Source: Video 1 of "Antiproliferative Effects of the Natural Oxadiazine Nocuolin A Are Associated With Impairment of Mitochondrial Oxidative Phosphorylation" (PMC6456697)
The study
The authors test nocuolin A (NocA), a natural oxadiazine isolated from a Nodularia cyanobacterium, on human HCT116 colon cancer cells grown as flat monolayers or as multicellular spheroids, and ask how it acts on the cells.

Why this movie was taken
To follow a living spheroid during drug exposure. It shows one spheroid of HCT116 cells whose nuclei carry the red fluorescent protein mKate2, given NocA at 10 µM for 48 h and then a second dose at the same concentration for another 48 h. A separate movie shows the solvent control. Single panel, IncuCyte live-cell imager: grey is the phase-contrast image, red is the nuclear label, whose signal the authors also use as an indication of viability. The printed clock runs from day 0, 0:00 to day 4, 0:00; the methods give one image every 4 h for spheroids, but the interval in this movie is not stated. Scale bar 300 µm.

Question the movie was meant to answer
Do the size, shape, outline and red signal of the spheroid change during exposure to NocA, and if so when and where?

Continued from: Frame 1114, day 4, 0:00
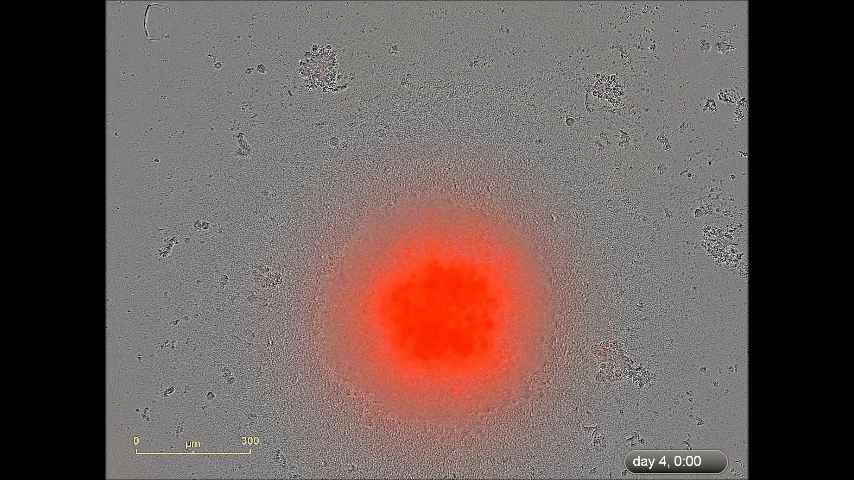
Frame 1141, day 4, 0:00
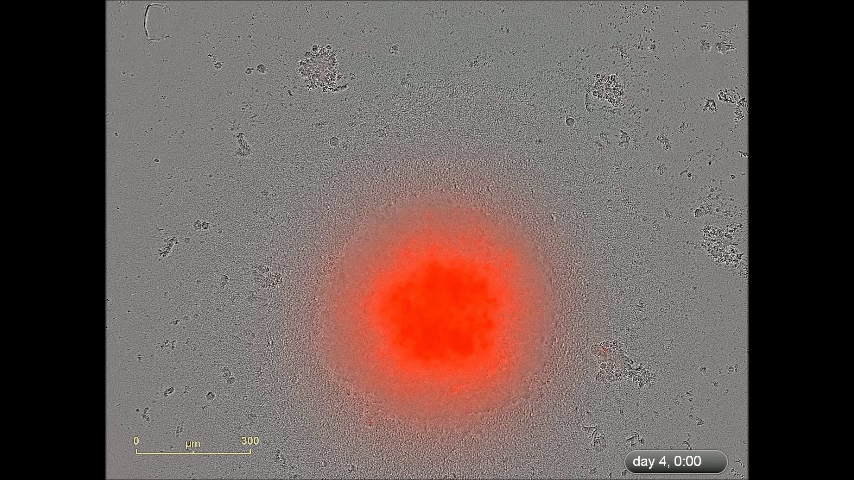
The spheroid does not change here: the clock still reads day 4, 0:00 and the core, shell, outlying clusters and particles all match, so this is the final moment held on screen. The slight differences in mKate2 texture within the core are compression, not cell loss, and the lack of change does not show that the core has stabilised.

As an endpoint, the near-saturated centre is about 335 µm wide inside a weakly labelled mass of roughly 600 µm. At the start, strong label filled a spheroid of 400-450 µm almost to its edge, and on day 1 it reached about 445 µm. Damage appeared first in the satellites, then in the outer shell, and the inward loss of mKate2 was clearest on day 2. The solvent-control spheroid ends at a similar total width, but strongly labelled nearly to its rim and with a compact, labelled satellite beside it. The pale shell and broken satellites are therefore probably effects of NocA, though only one spheroid of each kind is shown, while overall width is not a drug effect. The outside-in order fits a drug entering from the surface. Persistent mKate2 in the core does not prove that those cells are alive.

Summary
HCT116 cells form a cohesive spheroid that a drug must enter from its surface, while mKate2 reports how much nuclear protein its cells retain. At 0:00 the spheroid is compact, smooth and strongly labelled across 400-450 µm. Small satellite aggregates lose cohesion first, from about 6:00 on day 0, and are largely granular remains by day 1, 3:00. The spheroid's outer cells loosen more slowly: the rim is beaded by 12:00 on day 0, convincingly so by day 1, 12:00, and a paler shell surrounds the centre by day 2, 0:00. Material is displaced at day 2, 3:00, probably by the second dosing, since the control's medium change does the same, but the shell largely stays attached. The near-saturated centre, about 445 µm wide on day 1, narrows to about 395 µm by day 2, 9:00, 360 µm by 21:00 and 340 µm by day 3, 6:00, so shell cells are probably dying in place. From then to day 4, 0:00 it stays near 335 µm, inside a diffuse mass of roughly 600 µm.

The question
Yes, all four change, but not all changes point to NocA. The spheroid widens by roughly a quarter to a third, mostly in the first two days, and remains approximately round; the solvent control widens about as much, so growth probably contributes and width is not evidence of drug action. Its smooth edge becomes beaded (day 0, 12:00 to day 2, 9:00), then diffuse (day 4, 0:00), whereas the control's rim stays smooth and distinct until the last images, where it only blurs. Its mKate2 weakens at the margin during the first dose, then further inward, most clearly on day 2; the frames at 0:00, day 2, 9:00 and day 4, 0:00 show this best. The control's strong label instead spreads outward with its growth. The loosened satellites, the beaded rim and the inward loss of mKate2 are therefore probably NocA effects, with the limit that one spheroid of each kind is shown. Saturation leaves core viability unresolved.

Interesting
1. The labelled core stops shrinking after about day 3, 6:00. Poor NocA penetration, tolerant slow-cycling cells or slow mKate2 loss could explain this. The stall is fairly clear, but its cause is not. Sections stained for cleaved caspase-3, Ki-67 and hypoxia, drug measurements by depth, and regrowth of dissociated core cells could separate them.

2. The shell fades yet is not shed as a sheet, even when surrounding material is displaced at day 2, 3:00. Dying cells may stay bound by residual adhesion or matrix. I am moderately confident; slumping could contribute. E-cadherin, P-cadherin and death-dye imaging in confocal or light-sheet stacks, including height, would test it.

3. Satellites break up before the spheroid does, whereas those in the solvent control stay compact and labelled and several fuse with each other or with the spheroid. NocA thus seems to stop small aggregates from rounding up and joining, probably because their cells are exposed and dying. Confidence is moderate, since some looked poor at 0:00. Size-matched aggregates with and without NocA, with annexin V and DNA staining, would test it. The fine particles and the mKate2 haze should not be read as drug-driven shedding or leakage: the haze grows equally around the control, and the particles nearly so.

